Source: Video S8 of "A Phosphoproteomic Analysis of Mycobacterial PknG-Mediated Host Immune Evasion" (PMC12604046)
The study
The authors infect RAW 264.7 mouse macrophages with Mycobacterium bovis BCG, either wild type or lacking the secreted protein kinase PknG, and use phosphoproteomics to compare the host cells early in infection.

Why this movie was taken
It is one of eight fields of view filmed to check the infection conditions used for the proteomics. Live macrophages in a glass-bottom dish were given wild-type BCG carrying GFP at a multiplicity of infection of 4. Green is GFP, marking the bacteria; grey is the transmitted-light (bright-field) image, showing the unstained macrophages. Single panel, Zeiss 880 confocal, 63x oil objective. Imaging began 8 min after infection; the printed clock (read as h:min:s) runs from 00:08:00 to 01:12:31 over 50 frames, so about 79 s apart if evenly spaced. There is no scale bar and the pixel size is not stated.

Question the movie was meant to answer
Where are the bacteria relative to the macrophages over roughly the first hour after infection, and does this change with time?

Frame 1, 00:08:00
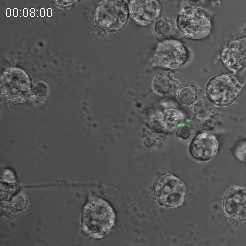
RAW 264.7 macrophages are professional phagocytes. Their surface receptors bind mycobacterial wall lipids and sugars, actin pushes membrane around the bound bacterium, and the resulting phagosome normally matures by fusing with lysosomes. Pathogenic mycobacteria and BCG resist that last step, and earlier work implicates secreted PknG. GFP reports where the wild-type bacteria are, not whether a phagosome has closed or matured, so this movie can test contact and probable uptake over the first hour.

At 8 min the encounter has barely begun. Most macrophages are rounded, with granular, vacuole-filled cytoplasm and short ruffles or filopodia at some edges, and they carry no detectable GFP in this optical section. One cell at the left edge has a long, thin process, perhaps a retraction fibre. The bacteria sit mainly in one curved, cord-like band, probably several bacilli held together by their waxy walls, so an average of four per cell is shared very unevenly. A trace of GFP also lies beside a macrophage at the right edge.

The band curves around a small, dark round body amid shrunken, granular cells that may be dying, and abuts a small refractile cell. That suggests surface attachment, though one focal plane cannot exclude partial engulfment.

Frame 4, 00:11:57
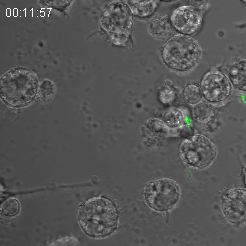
Bacteria are still being delivered to the macrophages, and most of the visible GFP is at cell surfaces or loose in the medium. A faint, thin strand, probably a few bacilli, first appears free between two macrophages, then lies against the top of the lower one. By 11:57 a similar strand trails from the underside of the upper cell. If it is the same strand, its first contact did not hold, as expected before receptors and actin secure the particle. A second bright bacterial group also turns up at 11:57, close beside a macrophage at the right edge; seen in one frame only, it may be binding or just passing.

The main cord swings off the dark body, straightens, then bunches into a brighter clump beside the small refractile cell. Tilting into focus or tugging by neighbours could do this, so it does not demonstrate engulfment.

The macrophages are actively probing. Several extend spikes, one withdraws its pointed protrusion, and the cell below the clump broadens and shifts toward it, though focus may contribute to the broadening. Most of the shrunken, granular cells barely move, which fits their being dying or dead.

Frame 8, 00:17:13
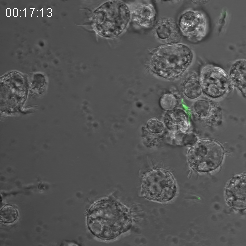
The largest bacterial cord is now held at a cell surface, while other bacteria remain unanchored. By 13:16 it has reopened from a clump into a band, so the earlier bunching was probably reversible tilting or folding rather than internalisation. Through 17:13 it follows the flank of the granular, refractile cell while its upper end projects between neighbours. This suggests adhesion without complete engulfment. A cord this long may be hard to enclose, or the cell may be too unhealthy to do so.

The GFP-positive group near the right-edge macrophage is gone by 13:16, having drifted out of view or focus. The faint strand trailing under the macrophage just below the cord fades in and out, and a similar one lies free at 17:13, which fits loose contact. Another tumbles free near the top. It carries GFP at 13:16, is dark but plain in bright-field at 14:35 and 15:54, and is partly GFP-positive again at 17:13, so bacteria can lose their signal simply by leaving the thin focal plane.

Nearby macrophages keep reshaping and extending spikes without visibly acquiring GFP. The long process at the left edge starts shortening after 14:35, probably by retraction, perhaps as adhesion at its tip releases.

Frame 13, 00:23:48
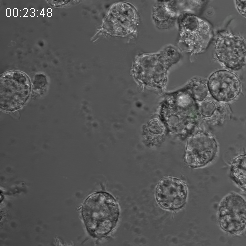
A macrophage is now taking over the bacterial cord, and this interval gives the best evidence so far for uptake. The cell at the cord's flank enlarges into a broad, vacuole-rich macrophage by 21:10, probably by rising into focus and spreading, so my suggestion that it was unhealthy looks wrong. The cord shortens and thickens against its edge at 19:51, nearly loses its GFP at 21:10 while a dark strand, probably the cord, still lies just outside the edge in bright-field, then reappears at 22:29 as a diffuse patch inside the cell outline at about a third of its earlier brightness, and is barely visible at 23:48. Actin-driven wrapping could draw it in, but it may instead lie above or below the cell. The rebound argues for movement through the focal plane rather than killing or GFP quenching.

The small round body, the condensed core of a granular cell nearby, lifts and then overlaps the same macrophage, lying over it or being engulfed. Near the top, the free strand stays visible in bright-field after its GFP fades, so absent GFP does not prove absent bacteria. By 21:10 it lies near a macrophage there.

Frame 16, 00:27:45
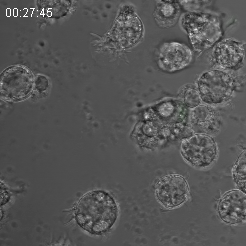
The macrophage carrying the bacterial cord is migrating, and the bacteria travel with it. It spreads away from the cluster over its smaller granular neighbour, while the GFP dims and shifts beside the bright round body at 25:07, then re-forms as a diffuse, granular band just inside the trailing margin by 27:45. Moving with the cell favours firm attachment or uptake over loose contact, but a cord pinned above or below the cell would do the same. The round body also moves along within a sharply bounded outline. A large phagosome would look like this, but so would a small condensed cell pressed over or under the macrophage, and one focal plane cannot separate them.

Near the upper right, a macrophage extends a pointed process toward a thin strand at 26:26 and has broadened by 27:45, when faint GFP appears on the strand; it is probably bacteria at or near the surface.

Elsewhere, actin-based probing is brief: one macrophage pushes out and withdraws a protrusion within about 80 s, another regrows a fan of spikes, and a third rounds up. None visibly gains GFP.

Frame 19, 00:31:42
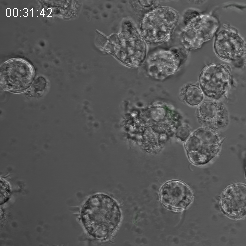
The GFP-positive macrophage pulls clear of the cells behind it, and its bacteria go with it. A gap opens beside the small round cell and its granular neighbour, which keep no visible GFP, while the bacterial band stays beside the round body in all four frames. This strengthens firm attachment or uptake over entrapment between cells, though it does not show that a phagosome has closed. The leading side becomes spiky and lobed, probably through actin-driven protrusion.

Elsewhere capture is still inefficient. A free bacterial strand appears near the large lower macrophage at 29:04, comes close to its edge at 30:23, then lies farther off and fainter by 31:42, with no lasting contact. At the upper right, the strand lights up at 30:23 and is mostly dark by 31:42, yet remains visible in bright-field. A thin thread now links it toward the macrophage, perhaps a filopodium or the strand's own end.

The upper macrophages reshape and crowd together without visible GFP.

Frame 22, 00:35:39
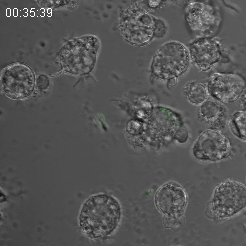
The macrophage holding the bacterial cord keeps it through all four frames, while the free bacteria are still meeting cells without visible capture. The GFP hugs the inner side of the cell's margin, sharpening at 33:01 and turning diffuse and granular by 35:39. That persistence supports firm binding or uptake, but a shallow phagosome and a cord pressed to the surface would look alike here. The round body beside it loses its sharp outline from 34:20, and by 35:39 a small granular body bulges over the same margin, so it has probably shifted out of focus rather than been digested.

At 34:20 one strand lies against the upper-left macrophage and another near the lower tip of the GFP-positive cell. Neither contact is visible at 35:39, when a larger but dimmer strand lies free nearby and a small brighter group sits just outside the round macrophage below. The upper-right strand also separates from its macrophage, so that link did not lead to visible capture.

The upper macrophages now disperse, so their crowding was temporary. One crawls toward the left-hand pair, extending processes ahead and keeping a tapered rear, without visible GFP gain.

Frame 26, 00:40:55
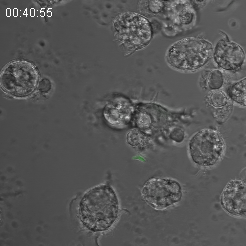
A migrating macrophage changes course and brings itself to the cell carrying the bacterial cord. Its process touches the small round cell of the left-hand pair at 36:58, but by 38:17 it has let go and moved toward the cluster. It is pressed against it with ruffled edges at 39:36 and rounded up, probably lifting out of focus, at 40:55. A GFP strand lying in the gap at 36:58 is no longer distinct once this cell arrives; capture, burial between cells or defocus could each explain that.

The cord's GFP fades over successive frames to almost nothing, while its host cell extends filopodia and a branched process. Earlier dimming reversed, so movement out of focus remains likelier than quenching or killing. A round body, probably the one that blurred earlier, is again sharply bounded inside the host's outline from 39:36, so it was not digested. A second small granular cell overlaps the host's lower margin, either covered or being engulfed.

Below, bacteria touch a macrophage at 36:58; a similar strand is free from 38:17, consistent with another failed contact, and lies beneath the cluster by 40:55.

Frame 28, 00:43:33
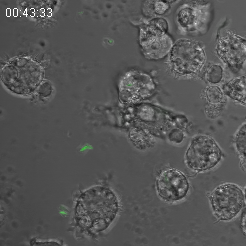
More macrophages now appear to be acquiring bacteria. The migrating cell that pressed against the cluster reaches over its upper side, blurred and irregular at 42:14, then rounds up there by 43:33 with a small GFP patch well inside its outline. It had passed a strand that vanished on its arrival, so it may have captured those bacteria, although bacilli lying above or below it would look similar. A fainter GFP trace also appears within a rounded macrophage below the cluster. Both signals are new and seen in only one frame, so uptake remains provisional.

The cord's host still carries a weak GFP trace near its upper margin, so the cord is not entirely lost from it.

Many bacteria remain extracellular: one bright strand lies in open medium and another just outside the large lower macrophage. That macrophage has withdrawn its long processes, and large vacuoles stand out near its base, possibly from fluid uptake or a shift in focus.

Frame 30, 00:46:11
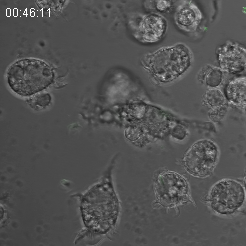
The round macrophage below the cluster keeps its faint GFP through all three frames, while the cell above loses its signal. The trace lies inside the cell at 43:33 and near its margin at 44:52 and 46:11, as the cell goes from smooth to spiky, so the bacteria are probably bound or in a shallow phagosome, though bacilli above or below would look similar. The cell above the cluster loses its GFP patch by 44:52 as it blurs and lifts out of focus, so its possible uptake remains unconfirmed.

The cord's host keeps its weak GFP along the upper margin and, by 46:11, extends a long process away from the cluster, so carrying bacteria has not stopped it from probing.

The large lower macrophage elongates and regrows a tapering process within about 160 s, probably by actin-driven protrusion, and its basal vacuoles no longer stand out. Its extension does not visibly capture bacteria: the nearby strand remains outside. The brighter free strand drifts toward the cluster as its GFP fades, and a new GFP spot sits beside an upper macrophage at 46:11, where contact is unproven.

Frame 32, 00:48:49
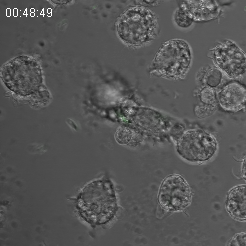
The cluster now holds two separate GFP groups, so more bacteria seem to be associated with it than the cord trace alone showed. The host's weak signal stays along its upper margin, while a new patch appears faintly at its opposite end at 47:30 and brightens by 48:49 beside the small granular round cell. These could be bacteria carried in by the blurred migrating macrophage, another part of the cord, or a new capture. The patch lies where cells overlap, so neither its owner nor internalisation is settled.

The round macrophage below loses its GFP at 47:30 as it smooths and rounds, and stays dark at 48:49; loose attachment, detachment or defocus would all fit.

Two strands remain free, and GFP beside the host's long process at 47:30 is not retained. The large lower macrophage shortens its process to a stub without visible capture, and a neighbouring macrophage moves up against the cluster, also without detectable GFP.

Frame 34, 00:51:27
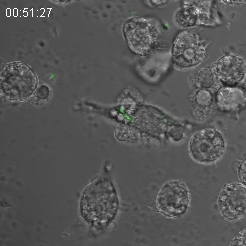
The cluster keeps its newer bacterial group even as its visiting macrophage leaves, so those bacteria are probably held by the cord's host or a small granular neighbour. The blurred macrophage lets go by 50:08 and lies between two upper macrophages by 51:27, while the GFP patch stays put and sharpens into a straight band at the base of the host's long process, beside several vacuoles. The visitor could still have left bacteria behind, and any it kept would be hard to detect out of focus. The band runs between two small granular cells, so bacteria wedged at a boundary would look like uptake. The upper of these was the round body framed inside the host; its granular fringe now bulges beyond the host's margin, so it was probably overlapped rather than fully engulfed. The host's weak upper-margin GFP also persists.

The host's process is now long and tapered. Bacteria near its tip at 50:08 are not retained; a smaller GFP spot near the left-hand pair at 51:27 may be the same group. GFP near the upper macrophages also changes place between frames, suggesting loose contact.

The large lower macrophage regrows a process, and the neighbour that had joined the cluster separates, neither with detectable GFP.

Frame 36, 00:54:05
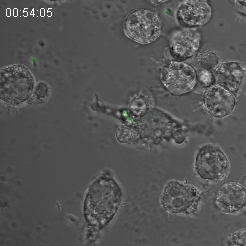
The host cluster retains its main bacterial band while the process beside it remodels. The process shortens and acquires a narrow, bent tip, but the band stays at its base in all three frames. That favours firm attachment or a shallow phagosome over loose contact, although bacteria trapped between cells would also persist. The upper-margin GFP is clear at 52:46 and only a trace at 54:05, so focus still matters.

The macrophage that visited the cluster comes into focus at 52:46 with several large vacuoles, then rounds up with fine spikes by 54:05. It shows no GFP, which weakens my earlier suggestion that it captured bacteria, without excluding bacilli above or below this plane.

Below, the large macrophage becomes spindle-shaped, then withdraws its upper process while extending its lower end. A bright GFP spot near that end is not visibly captured; two dim strands lie outside the cell at 54:05. Bacteria near the left-hand pair also remain free.

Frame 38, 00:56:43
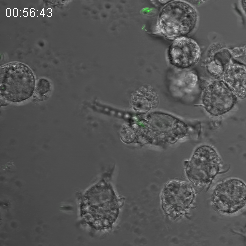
The macrophage holding the bacteria keeps its grip while it polarises. Its process straightens and lengthens again around a row of vacuole-like beads, its opposite end flares into a thin ruffle, and the GFP band stays at the process base in all three frames, dimming slightly. Retention through opposing protrusions favours firm attachment or a shallow phagosome, though the small granular neighbour still abuts the band. The round cell above becomes more distinct from the host, which argues against its having been engulfed.

The vacuolated macrophage that earlier visited the cluster turns angular, then lifts out of focus, so any bacteria it carries are unreadable.

Bacteria elsewhere remain mobile. The strand by the left-hand macrophage compacts near its upper margin at 55:24, then only a trace lies beyond it. At the top, one GFP patch lies free and another near a macrophage's pointed projection, without proven contact.

The large lower macrophage withdraws its lower process by 55:24, then regrows an upper one. A dim bacterial strand stays just outside.

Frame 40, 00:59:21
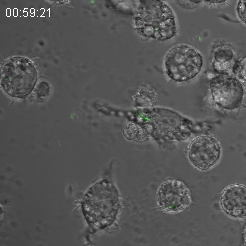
Three more macrophages now show bacteria within their outlines, so capture may be spreading beyond the cord's host. The round macrophage below the cluster carries GFP at its lower margin at 58:02 and slightly farther in at 59:21, as it smooths and then grows fine spikes, consistent with binding or a shallow phagosome. It is the same cell that went dark at 47:30, so either its bacteria have come back into focus or it has met new ones. The upper macrophage moves over the place where GFP patches lay and shows a faint spot at 58:02, then a clearer one among its vacuoles at 59:21. A tiny spot also appears inside the left-hand macrophage at 59:21. Uptake is plausible, but bacilli above or below the cells would look similar.

The host retains its bacterial band while its ruffled end extends into a process, showing continued actin-driven remodelling. The blurred macrophage moves to the right-hand group and apparently overlaps a cell there by 59:21.

The large lower macrophage briefly forms a rounded bleb or ruffle and regrows its lower process. Its neighbouring strand remains outside, losing detectable GFP while still visible in bright-field.

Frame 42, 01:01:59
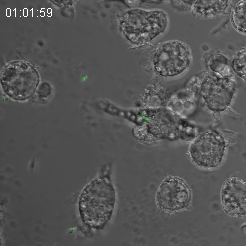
The vacuolated macrophage crawls back from the right-hand group to the bacteria-bearing cluster, crossing the gap by 01:00:40 while the cell it had overlapped becomes distinct again. It then settles against the host's upper side, with a lobe reaching back to that cell. Such fast travel suggests weak adhesion, perhaps over its neighbours since it stays out of focus. It carries no detectable GFP.

The host keeps its bacterial band at the base of its long process, but retracts the opposite, ruffled process into a beaded stub. The stability of the band continues to favour firm attachment or uptake.

Other macrophages differ in how well they hold bacteria. The round macrophage below fades to a trace at 01:00:40, then loses its GFP, so retention there is unproven. The upper macrophage keeps a small spot among its vacuoles in all three frames as it changes shape, with a second spot at its margin from 01:00:40, which makes binding or uptake there more likely. The left-hand macrophage also holds a faint spot inside its margin in all three frames, with another just outside by 01:01:59: possible binding or uptake.

Free bacteria remain, including a strand beside the large lower macrophage's withdrawn lower end.

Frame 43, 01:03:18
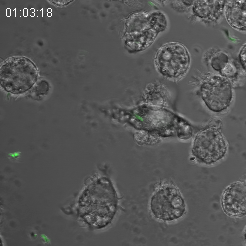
The host macrophage draws its body up around the bacterial band, which strengthens the case for uptake. Its long process shortens and broadens into a wedge, and the band, previously at the process base beside the small granular neighbour, now lies farther inside the host's outline, clear of that neighbour. Simple trapping between those two cells is therefore less likely, though bacilli above or below the host would look the same.

The vacuolated visitor no longer occupies the gap, while the host's centre turns bright and blurred; it may have climbed over the host or left the focal plane.

Elsewhere, the left-hand macrophage loses its internal spot and keeps only a trace just outside, so uptake there remains unproven. At the upper right, a strand previously visible only in bright-field is probably the one now partly GFP-positive, consistent with movement through focus. Other bacteria lie free.

The upper macrophage pinches into lobes yet still carries a weak GFP spot among the vacuoles of its lower lobe, so its bacteria stay with it through a strong shape change. The large lower macrophage sends out a side process without visible capture.

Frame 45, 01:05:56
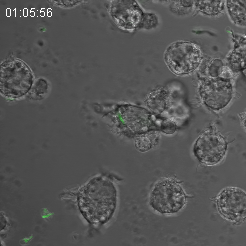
The host macrophage keeps its bacterial band while its body shifts and rounds up around it, which continues to favour uptake or very firm binding. The band travels with the host by about half a macrophage diameter, while the small granular neighbour below barely moves with them. The bacteria therefore belong to the host rather than being trapped against that neighbour. The long process shortens to a blunt stub, and the band turns but stays inside the outline. A fainter, diffuse GFP signal persists near the host's centre in all three frames, possibly more bacteria just outside the focal plane.

The vacuolated visitor probably climbed over or under the host: the host's bright, blurred centre clears by 01:05:56, just as a blurred vacuolated body appears at its far end. It shows no clear GFP.

At the upper right, a macrophage moves into view and extends a spiky process with GFP at its tip by 01:05:56, probably a new contact rather than proven capture. A nearby strand loses GFP in one frame and partly regains it, consistent with movement through focus. The upper macrophage's internal spot dims to a trace, and the left-hand macrophage's marginal trace disappears and returns, suggesting surface-bound bacteria. Other strands remain free.

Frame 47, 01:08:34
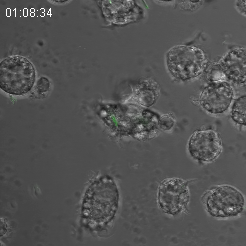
The host macrophage contracts around its bacterial band without losing it, which further favours uptake or very firm binding. Its long process is almost gone by 01:07:15, and by 01:08:34 the compact, fringed body shows more prominent vacuoles, from remodelling or a focus shift. The band stays inside the outline, and the fainter diffuse GFP near the opposite end persists. The small granular neighbour now blends into the host's lower margin, so it is either overlapped or being engulfed. The blurred visitor leaves the host's far end and probably passes behind the round cell above, where a dark, out-of-focus shadow appears.

Other contacts remain unstable. The GFP at the upper-right macrophage's process tip is gone by 01:07:15, along with the process. The nearby strand, partly GFP-positive at 01:05:56, is dark at 01:07:15 and by 01:08:34 rests one end on a macrophage's top, probably out-of-focus bacteria making contact. The lobed upper macrophage again shows small GFP spots within its outline from 01:07:15, consistent with bacteria it already carried returning to focus. The left-hand macrophage's trace now lies just outside its margin, so it is not internalised. The large lower macrophage withdraws its side process without capture.

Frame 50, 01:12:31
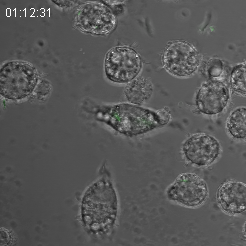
The host macrophage still holds two bacterial groups as it stretches from a compact body into a spindle and regrows a process. The band dims at 01:09:53 and sharpens again by 01:12:31, while the diffuse GFP near the opposite end persists and brightens. Retention through repeated remodelling favours uptake or very firm binding, without proving closed phagosomes.

The round macrophage below the cluster, the same cell that gained and lost GFP before, shows it again: a thin strand near its centre at 01:09:53, then nearer its upper margin as the cell turns from spiky to smooth and tapered. Bacteria moving in and out of focus or a new contact could explain this. The lobed upper macrophage shows its small spot among the vacuoles at 01:09:53 and 01:12:31, but not at 01:11:12.

The vacuolated visitor emerges beside the small round cell, sharp and without detectable GFP by 01:12:31, further weakening the idea that it captured bacteria.

At the upper right, the strand touching a macrophage's top lights up with GFP at its free end at 01:09:53, showing that it is bacteria. By 01:11:12 it is free again, so that contact failed too. After an hour, bacteria remain divided between retention by few cells and unstable contact or open medium.

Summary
RAW 264.7 macrophages find bacteria by moving and probing with actin-driven processes; in other work, receptor binding then leads to engulfment. Here, at 8 min, most visible GFP-BCG formed one cord-like group against cells in a cluster, and nearly all macrophages lacked GFP. Between 19:51 and 23:48 a spreading macrophage took over the cord, and by 31:42 it had carried it away from neighbouring cells. That signal faded almost to nothing around 40:55 and later returned weakly. A second patch appeared in the same cluster at 47:30 and became a band that stayed with the host while its processes extended and retracted. From 01:03:18 the band lay farther inside the host's outline and then moved with it, away from a granular neighbour; at 01:12:31 the host held two groups. An upper macrophage carried tiny spots in most frames from 58:02. One round macrophage below the cluster gained GFP at 43:33, 58:02 and 01:09:53, losing it in between. Most other contacts failed within a few frames, and free bacteria remained throughout.

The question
The movie answers partly. Bacteria are mostly extracellular or at cell surfaces at 00:08:00. By 00:59:21 and 01:12:31 GFP also lies within the outlines of several macrophages, so association with cells probably increases. The change is uneven, and free strands persist at 01:12:31. The best evidence for uptake is the band that stays with its host from 48:49 to 01:12:31, shifts inward at 01:03:18 and travels with that cell. Bacteria above, below or folded into the surface would look similar in one plane, so internalisation is not proven. Phagosome maturation and killing cannot be read. One field gives no reliable rate: in another field of the same experiment, several macrophages hold much brighter GFP within their outlines, one for more than half an hour.

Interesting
First, one polarised macrophage retains most of the lasting bacteria. Clumped BCG may make the dose uneven, or this cell may be unusually phagocytic; J774 macrophages do engulf clumps of a related mycobacterium (PMC5047892). Its shape need not reflect infection, since the large GFP-negative lower macrophage also elongates. The unevenness is clear, its cause uncertain. Compare dispersed with clumped BCG, using z-stacks and outside-only antibody staining.

Second, free strands switch between GFP-positive and dark while staying visible in bright-field (13:16 to 17:13, and 01:08:34 to 01:09:53). Death or plasmid loss would not reverse within minutes, so the thin confocal section probably misses them, and GFP in one plane undercounts bacteria. Confidence is moderate. Test with z-stacks and a mycobacterial wall stain.

Third, a vacuolated macrophage repeatedly joins and leaves the host cluster, and small granular cells travel with the host. One that looked enclosed from 23:48 had re-emerged beside it by 55:24, so it was probably overlapped, not engulfed. Crowding, attraction to infected or dying cells, or attempted efferocytosis could explain this. The movements are fairly certain, their purpose is not. Test with differently labelled macrophages, an apoptosis marker and uninfected controls.

